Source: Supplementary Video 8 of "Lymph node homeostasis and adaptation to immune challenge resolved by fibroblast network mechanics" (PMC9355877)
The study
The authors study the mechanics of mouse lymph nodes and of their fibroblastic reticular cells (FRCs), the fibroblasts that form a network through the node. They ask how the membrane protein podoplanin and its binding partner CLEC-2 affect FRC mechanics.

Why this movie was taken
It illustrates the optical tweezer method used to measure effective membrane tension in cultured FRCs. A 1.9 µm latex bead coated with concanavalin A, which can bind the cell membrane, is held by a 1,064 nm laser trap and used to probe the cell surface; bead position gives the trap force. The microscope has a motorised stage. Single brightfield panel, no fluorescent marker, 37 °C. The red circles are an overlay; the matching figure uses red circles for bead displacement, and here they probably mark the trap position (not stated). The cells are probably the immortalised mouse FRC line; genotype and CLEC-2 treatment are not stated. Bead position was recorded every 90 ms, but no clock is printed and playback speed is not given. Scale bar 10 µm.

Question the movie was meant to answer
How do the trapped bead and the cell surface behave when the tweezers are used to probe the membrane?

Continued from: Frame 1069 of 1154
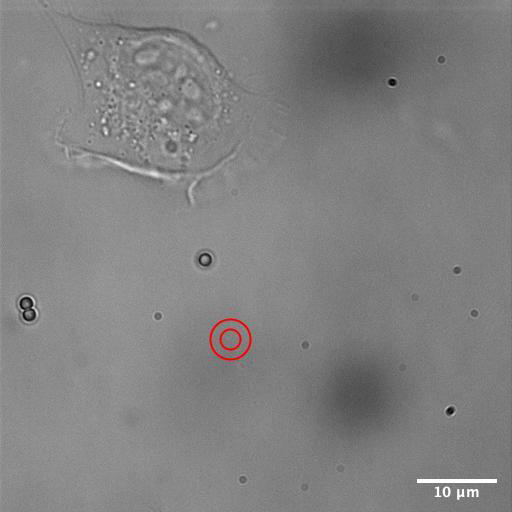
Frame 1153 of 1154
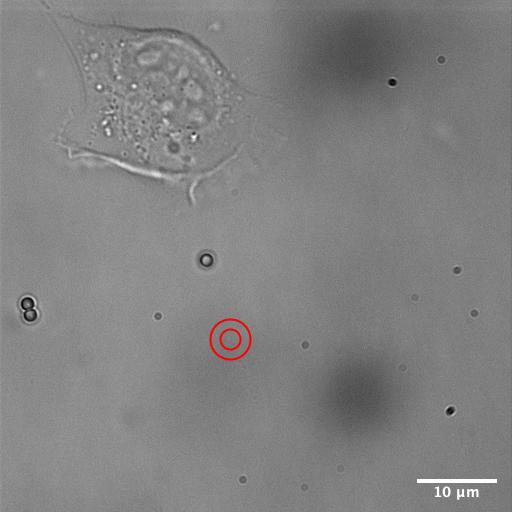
With the trap still empty, the cells are back at rest and no membrane is visibly under load. The neighbouring cell, the single attached bead and the touching pair drift together by only about 0.2 µm, so the stage is essentially parked. The pair keeps its place relative to the single bead, which suggests firm attachment and fits the view that it was there before the recoil and does not include the probe.

The neighbouring cell's concave edge and spike hold their shape, consistent with balanced contractility and adhesion after the ride. Its perinuclear vesicles rearrange by a few tenths of a micrometre, probably through organelle transport, so it remains active. The probed cell stays out of view, so the fate of the probe bead and the recovery of the membrane after the recoil cannot be judged.

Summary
A fibroblast's plasma membrane is fluid but pinned to its actomyosin cortex. When a bead bound to surface glycoproteins is pulled away, lipid can flow into a thin tube whose pull reflects bending stiffness and effective tension, including membrane-cortex attachment.

Times are frame numbers, because playback speed is unknown. The stage brought the cell to the trapped bead by about frame 50, and they stayed in contact until about frame 195. Withdrawal then loaded the bead, whose offset toward the cell peaked at about 0.6 µm near frame 239 and fell to about 0.35 µm by frame 269. Through five further pulls, to about 25 µm by frame 950, the offset rose to 0.5–0.6 µm in each pull and relaxed in each hold. The relaxed level crept from about 0.4 to 0.53 µm. In the next, fastest pull the bead left the trap near frame 1012, at about 27 µm, and moved at least 22 µm toward the cell. It was out of view by frame 1063. The stage then moved the cells sideways, and at frame 1153 the trap was empty.

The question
The movie answers this well in outline. The bead follows the receding cell by a fraction of a micrometre, shows a first peak and drop, then a load that rises in pulls and relaxes in holds, and finally recoils cellward. Frames 195–269 show loading and yielding, frames 269–1011 the pulls and holds, and frames 1011–1063 the escape and recoil. The cell edge shows no resolved puckering or bleb. The free bead was not visibly displaced when the stage moved at similar speed before contact, so drag does not explain the offset. Together this fits a membrane tether with a static and a speed-dependent force, and the recoil is the strongest evidence.

The tube itself was never resolved. Without trap stiffness, force calibration or a clock, tension cannot be calculated. Escape under load is favoured, but laser shut-off is not excluded. Nothing here tests podoplanin or CLEC-2.

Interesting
The offset peaked near frame 239 and then dropped abruptly although the cell stayed withdrawn. The membrane probably peeled from the cortex as ERM-type linkers released; in 3T3 fibroblasts and neurons such a peak is read this way [PMC9887938]. Confidence is moderate, since several lectin bonds breaking at once would look similar. Calibrated force traces with ERM inhibition or constitutively active ezrin would test it.

The surface apparently supplied over 25 µm of tube while the static offset rose by only about a third. This suggests a large membrane reservoir that is drawn down slowly, although trap drift could contribute to the rise. Confidence is moderate for the supply and low for depletion. The escape came at the highest offset, during the fastest pull, so a trap overcome by viscous load is as plausible as an exhausted reservoir. Logging laser power, imaging a membrane dye and comparing cells with depleted caveolae or folds would help.

Each hold brought a partial relaxation of up to about 0.1 µm in offset. Lipid flowing past cortex-anchored proteins could explain this. Confidence is moderate. Pulling at several known speeds, with and without CLEC-2, would show whether podoplanin changes this resistance as well as the static tension.

